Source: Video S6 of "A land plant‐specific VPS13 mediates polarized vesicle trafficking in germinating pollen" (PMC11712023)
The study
The authors study AtVPS13a, a VPS13-family protein of Arabidopsis thaliana, and test what it does in pollen after pollination and during germination, using mutants, fluorescent reporters and live confocal imaging.

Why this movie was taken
It compares a secretory vesicle marker, RabA4B, in pollen with and without working AtVPS13a. Pollen was placed in liquid germination medium (with epibrassinolide) on a glass-bottom dish, without a stigma. Three panels side by side. Left: pollen with functional, Venus-tagged AtVPS13a, also carrying mCherry:RabA4B; the colours shown are taken to be the RabA4B signal, as the caption implies. Middle and right: two representative fields of atvps13a mutant pollen (T-DNA insertion) carrying Venus:RabA4B. Signal is in false colour, apparently from purple/blue (low) through green and yellow to red/white (high); no colour key is given. The outer pollen wall can autofluoresce. One frame per minute, clock printed from 1 to 60 min. A red scale bar is in the middle panel; its length is not legible.

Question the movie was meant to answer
How is the RabA4B signal distributed inside the grains over the hour, and does this differ between the two genotypes?

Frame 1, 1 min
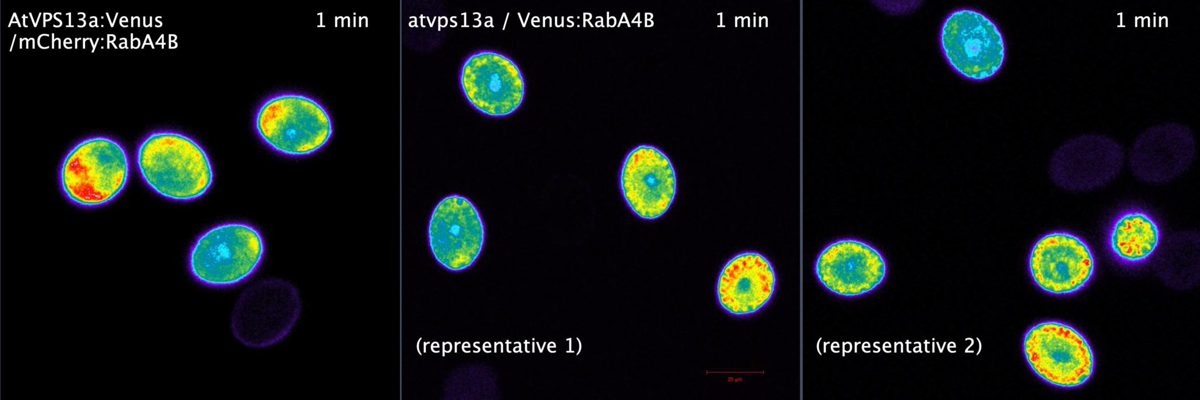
Each pollen grain is a large vegetative cell carrying two sperm cells inside a tough wall. To germinate, the vegetative cell must choose one exit site and send secretory vesicles there, delivering membrane and wall material for a tube. RabA4-type GTPases mark trans-Golgi-derived vesicles on this route, so RabA4B should report where secretory cargo gathers. VPS13 proteins, in yeast and animals, are thought to move lipids in bulk between membranes at contact sites. The movie asks whether pollen lacking AtVPS13a can still concentrate its vesicles. With no stigma to give a contact cue, any polarity must arise within the grain, in a medium whose epibrassinolide promotes germination.

At 1 min the grains are plump ovals, so probably already hydrated, and none has a tube. In functional pollen, RabA4B is already uneven, with broad cortical patches on one side of most grains, though one grain is more diffuse. In mutant pollen it is speckled through the cytoplasm or around the whole periphery, without one dominant side. The low-signal centre in many grains is probably the vegetative nucleus or sperm cells. Brightness varies between grains, and the fluorophores differ, so distribution matters more than intensity. The faint grains probably lack the reporter, showing mainly wall autofluorescence.

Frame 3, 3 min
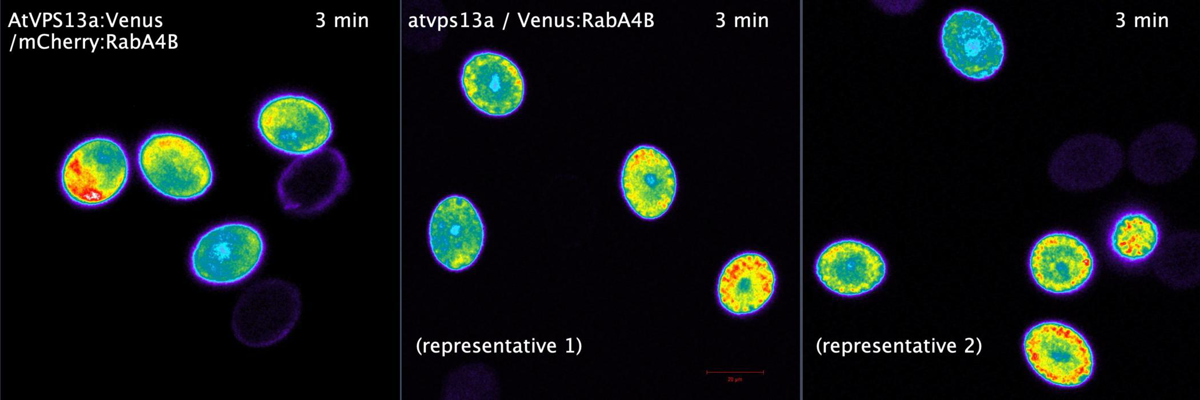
In pollen with functional AtVPS13a, the vegetative cell is redistributing its RabA4B compartments within minutes, and the accumulations are not yet committed. In the strongest grain, the broad cortical patch has tightened toward one edge, where signal now peaks. In the grain farthest toward the mutant panels the patch has largely dispersed, and in the dimmest labelled grain the small patch at one end has faded. Such opposite changes in one field argue against general bleaching or focus drift. Probably vesicle delivery and removal are still competing between cortical sites, as polarity patches do in yeast before one wins. One caution: an unlabelled grain arrived beside the grain whose patch dispersed, and may have tilted it.

Mutant grains keep nearly the same speckled or peripheral pattern, with no new dominant side. Their RabA4B compartments thus seem less mobile, or at least not collectively redirected, though two minutes is too short to call this a polarity failure. No grain has germinated.

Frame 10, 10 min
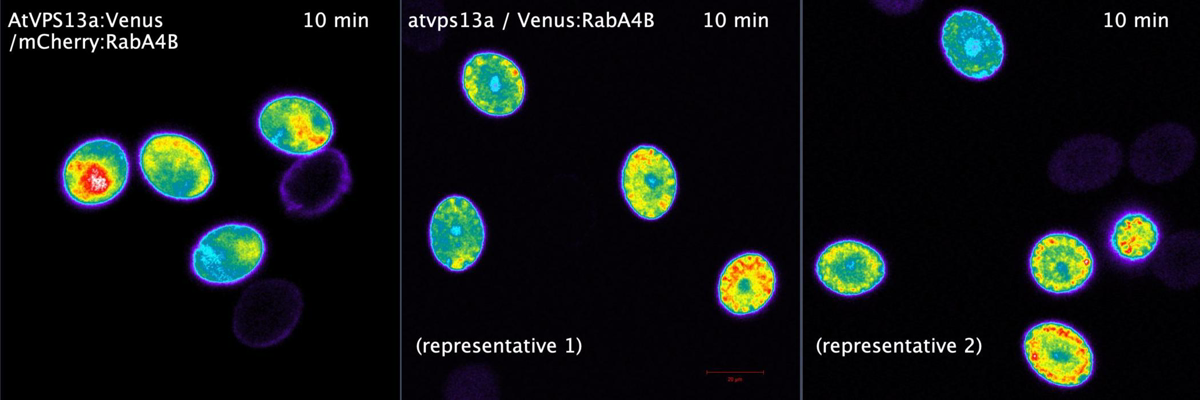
In pollen with functional AtVPS13a, all four labelled vegetative cells keep relocating their RabA4B compartments as coherent masses, still without settling on an exit site. The strongest grain's accumulation has compacted and its peak has moved inward from the edge. Its neighbour built a cortical cap that shifted along the membrane and then weakened. The grain whose patch had dispersed gathered signal internally, then at the cortex facing the unlabelled grain. In the dimmest grain, the end patch has returned while the low-signal region moved to the opposite end. Regrowth after loss supports the earlier idea of competing sites, and the unlabelled grain has hardly moved, so tilting is a less likely cause. Probably actin-based transport is rearranging the cytoplasm, though one optical plane cannot exclude movement in depth.

Mutant grains keep their peripheral speckles and central low-signal region, with only local flicker. This strengthens the case that, without AtVPS13a, collective redistribution is weak rather than merely aimed at the wrong site. No grain has a tube.

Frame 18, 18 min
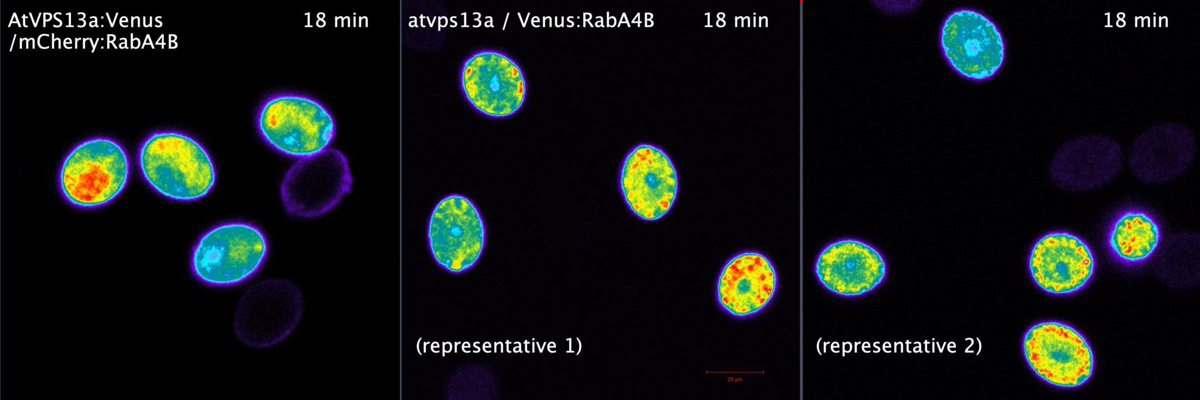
In pollen with functional AtVPS13a, the vegetative cell builds and abandons RabA4B foci within a few minutes. The grain next to the strongest one shows the competition best: it briefly held two accumulations, and the smaller cortical focus faded by about 15 min as the larger cap strengthened and spread inward, then began to spread back toward the lost site. The grain touching the unlabelled one lost its contact-facing focus by about 13 min and by 18 min had a new one near the opposite end, so contact is not fixing polarity. The dimmest grain's end patch faded and partly re-formed, while its low-signal region, perhaps the vegetative nucleus or sperm cells, moved inward from the cortex. The strongest grain keeps its side, but its peak has softened and broadened.

Probably vesicles are captured and released faster than any site can stabilise. Mutant RabA4B remains speckled around a nearly stationary low-signal centre, suggesting weak bulk cytoplasmic movement as well as absent polarity. No grain has germinated.

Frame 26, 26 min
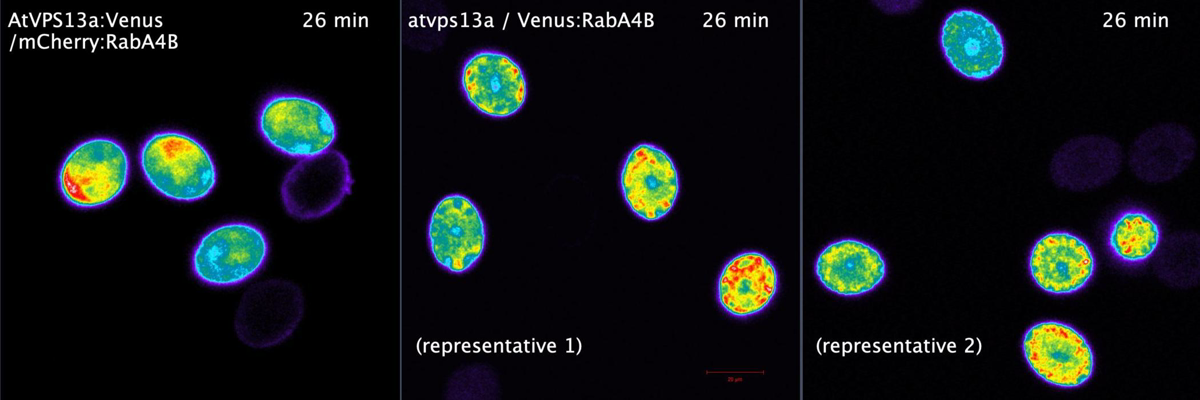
In pollen with functional AtVPS13a, one of the four vegetative cells now seems to be holding a cortical domain, while the other three still build and lose theirs. In the grain beside the strongest one, RabA4B draws back from the site of the lost focus into one cap, which peaks near 23 min, dips and rebuilds in place by 26 min, while low-signal areas appear at the opposite cortex. The strongest grain moves its internal accumulation out to the membrane by 21-22 min, loses that focus at 23-24 min, then packs a new one against the membrane on the same side at 25-26 min. It thus keeps a side although release can still outpace capture. The other two grains lose their end foci, one by 21 min and the other after 22 min, leaving diffuse internal signal.

In the first mutant field, fine RabA4B speckles are starting to merge into larger clumps beside low-signal pockets at the cortex; in the second they hardly move. Vesicles can therefore cluster locally without AtVPS13a, but no broad cap forms. No grain has a tube.

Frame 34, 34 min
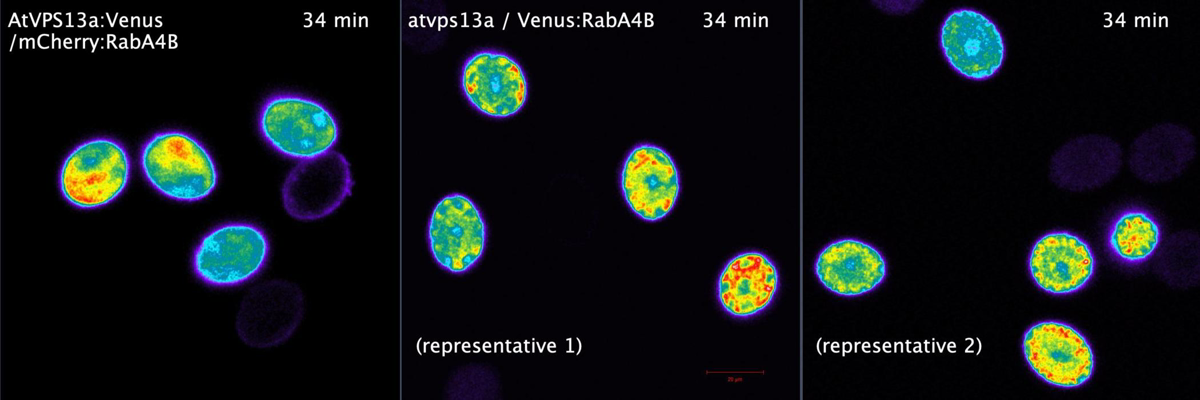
In pollen with functional AtVPS13a, the vegetative cell can load RabA4B strongly at one cortical site and still lose it within minutes. The strongest grain's focus reaches its highest level yet at 29-30 min, then collapses by 33 min into a band running inward, leaving broad signal on the same side. Its neighbour keeps its cap in place throughout; the cap peaks near 31 min and weakens, while an arm of signal extends along the adjoining cortex. Its side is thus more stable than the amount of RabA4B held there, probably because vesicles keep turning over at a retained site. The grain's outline also becomes slightly peaked over the cap, so the wall there may be starting to yield. The two weaker grains form only transient accumulations, which fade by 34 min. A slight focus shift could add to this shared dimming, but not explain the strongest grain's rearrangement.

Mutant RabA4B shows neither build-up nor dispersal on this scale. In the first mutant field clumps keep enlarging slowly around rounded low-signal pockets; in the second the same speckles stay put. No grain has germinated.

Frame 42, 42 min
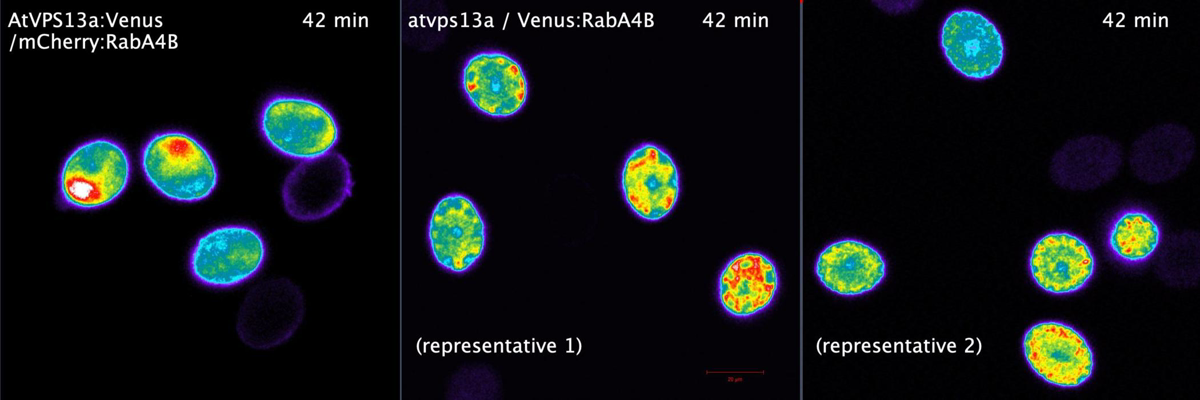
In pollen with functional AtVPS13a, the strongest vegetative cell rebuilds its RabA4B focus on the side it had kept and appears to begin opening an exit there. Signal gathers at the cortex from 35-36 min, matches the earlier peak by 39-41 min and exceeds it by 42 min, while the rest of the cytoplasm dims. The cell is therefore probably concentrating existing vesicles, with delivery and capture reinforcing each other. At 41 min faint signal appears abruptly just outside the wall beside the focus, reaching about 2.5 µm, and bright field of the same field (Video S3) shows a small bump there. This is probably a first bulge, though secreted wall material is possible. The same recording shows that the faint grain next to the dimmest one, which carries AtVPS13a:Venus but no RabA4B reporter, has pushed out a dome by 35 min.

The neighbour draws an inward streak into a compact cap at its retained site, which dips near 39 min and recovers. The grain touching the unlabelled one gains a modest end accumulation by 41-42 min; the dimmest forms only a brief spot at 40 min.

In the first mutant field clumps enlarge further, but local clustering still does not grow into a dominant domain.

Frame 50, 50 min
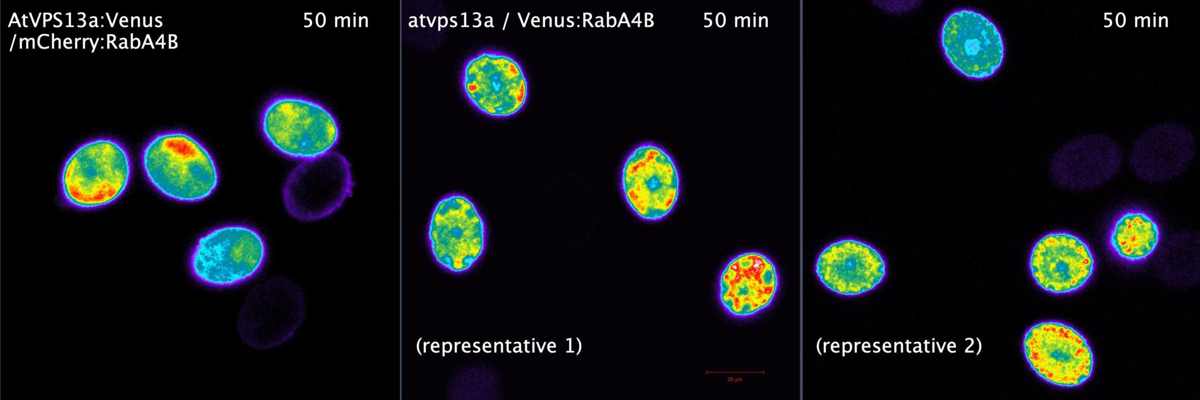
In pollen with functional AtVPS13a, the strongest vegetative cell loses its largest RabA4B focus soon after the bump appears outside its wall. The focus is biggest at 43 min, then collapses by 44-45 min; broad signal stays on that side and flattens into a cortical band by 49-50 min. The signal outside the wall persists but does not lengthen, so the bulge has probably stalled, or a plug of wall material sits there. In other Arabidopsis pollen, loss of vesicle accumulation accompanied rare bulges that failed to become tubes (PMC4404733).

Its neighbour shows site memory best: its cap drains into a streak reaching across the grain by 45-46 min, then reforms at the original cortex by 49-50 min. Probably a cortical landmark persists while cytoplasmic flow or vesicle release empties it. The grain touching the unlabelled one builds a new focus away from the contact, peaking near 47 min and fading by 50; the dimmest gains an end patch at 43-46 min, then loses it to a rounded internal mass. This opposite timing argues against focus drift.

Mutant RabA4B shows no dispersal or regathering, although clumps and cortical low-signal pockets continue to grow in the first field.

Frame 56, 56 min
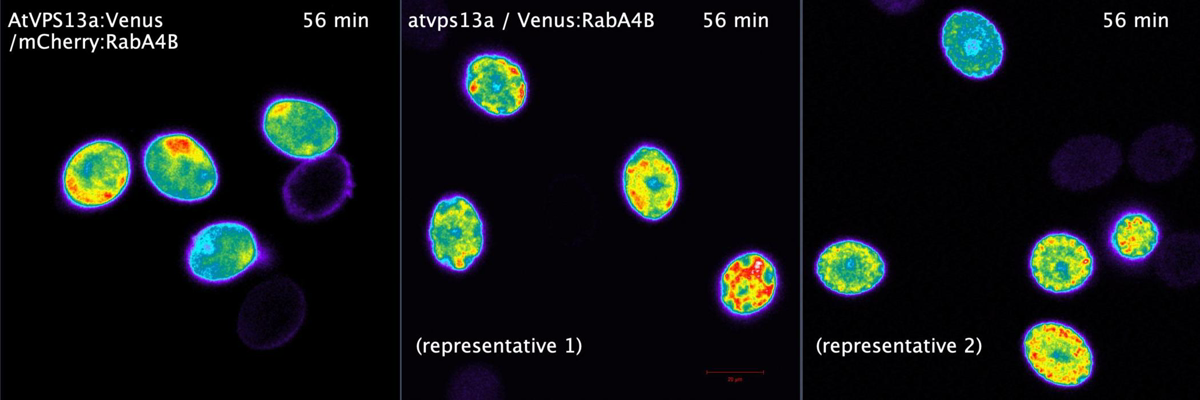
In pollen with functional AtVPS13a, the dimmest vegetative cell sends RabA4B compartments toward one end and opens an exit there. Its rounded internal mass moves outward from about 54 min and packs against that end by 56 min, while faint signal appears outside the wall there at 54-55 min and enlarges. The grain also shifts about 2 µm the opposite way, as a push from emerging material would cause. Bright field of the same field (Video S3) shows blurred, dark material at this spot from 54 min, so this is either a tube below focus or cytoplasm being released. This grain has the weakest overall signal, so local targeting probably matters more than total RabA4B.

The strongest grain's neighbour again empties its cap by 52 min and refills the same site from 53-54 min, supporting a persistent landmark. The grain touching the unlabelled one briefly forms a contact-facing focus at 54 min, then builds a larger one away from it. The strongest grain's cortical band breaks into smaller patches by 56 min, and its small bump outside the wall stays the same size.

Mutant clumps and speckles show no cap or bulge.

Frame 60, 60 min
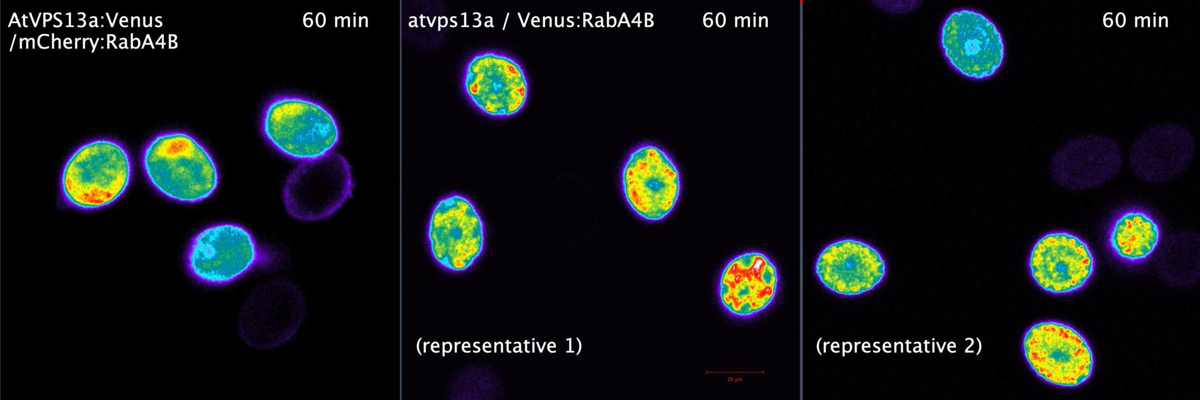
In pollen with functional AtVPS13a, the dimmest vegetative cell loses contents through its exit. Faint signal spreads to roughly 10 µm from the wall by 60 min, while the RabA4B cap behind it fades and the grain dims and shortens. Bright field of the same field (Video S3) shows irregular, blurred clumps moving away from the exit with no tube outline, and the grain losing about 5% of its length between 53 and 60 min. Together these favour cytoplasm escaping from a failed exit site, but a tube growing below focus, with the grain tilting, is not excluded.

The strongest grain regathers its patches along one edge, beside a bump that still has not elongated. Its neighbour holds its cap at the retained site, peaking near 57 min and broadening by 60, while the grain touching the unlabelled one spreads its focus along the cortex away from the contact.

In the second mutant field speckles stay put to the end; in the first, coarse clumps persist around growing cortical pockets. These grains suggest that AtVPS13a supports collective RabA4B movement, though not local clustering. Lipid supply, or cytoplasmic activation more generally, could underlie this; the movie cannot separate them, and it shows few grains with different fluorophores.

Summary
To germinate, the vegetative cell must gather secretory vesicles at one exit site. With functional AtVPS13a, RabA4B is uneven at 1 min and then moves as coherent masses. Foci form, disperse and re-form within minutes, probably through actin-based transport and changing capture at the cortex. Two of the four labelled grains come to favour one side. The strongest builds foci at 21-22, 25-31 and 38-43 min and loses each; a bump about 2.5 µm tall appears beside the last one at 41 min and then stalls. Its neighbour repeatedly empties and refills one cortical cap. The dimmest grain packs RabA4B against one end by 56 min, and signal spreads outside its wall from 54 to 60 min, more likely escaping cytoplasm than a tube, though a tube below focus is possible.

In atvps13a mutant grains, RabA4B stays speckled around mostly stationary low-signal centres. Clumps coarsen slowly in the first field, while the second is almost frozen; no broad cap or bulge forms. AtVPS13a thus appears to support collective redistribution; a lipid-transfer role is plausible but untested here.

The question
The movie answers the distribution question clearly for these grains, but the mechanism only partly. With functional AtVPS13a, RabA4B forms changing, one-sided accumulations: compare 1, 10, 34 and 43 min. Patterns 10 min apart correlate at only about 0.4-0.8, against 0.9-0.99 in mutant grains, where signal remains scattered or peripheral with no dominant, relocating domain. The genotypes therefore differ in both asymmetry and dynamics. Few labelled grains, different fluorophores and a single optical plane limit the comparison. With functional AtVPS13a, exits open in two RabA4B-labelled grains, and bright field of the same field (Video S3) shows a third, reporter-negative grain with a dome from 35 min, but no clear tube forms within the hour. The movie cannot show that RabA4B focusing causes exit, or whether its absence is a direct effect of losing AtVPS13a rather than of grains that never became active.

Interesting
1. *A site that outlasts its vesicles.* The strongest grain's neighbour refills the same cap, with peaks near 8, 16, 23, 31, 37, 42, 50 and 57 min, so every 5-8 min, and its outline becomes slightly peaked there from about 30 min. A cortical landmark may persist while delivery pulses. In other Arabidopsis pollen, ROP activators gather at the future exit minutes before emergence and can shift sideways (PMC12043234). Return is clear; rhythm is suggestive in this grain and not evident in the others. Test: image RabA4B with ROP, actin and calcium reporters at faster intervals in many grains.

2. *Coarsening in one mutant field.* In representative 1, fine speckles become larger clumps around rounded low-signal pockets at the cortex, already by 18-26 min and strongly by 42-60 min; representative 2 does not coarsen. Vesicles may aggregate, or vacuoles may enlarge and confine them. Coarsening is clear, its cause unknown. Test: add tonoplast and Golgi markers, and use electron microscopy.

3. *A bulge that loses its vesicles.* The strongest grain's largest focus collapses two to three minutes after its bump appears, and the bump never lengthens. Continued delivery may be needed to turn a bulge into a tube. Confidence is moderate for the timing, low for the cause. Test: follow RabA4B with wall stains through successful and stalled bulges, and disrupt actin.

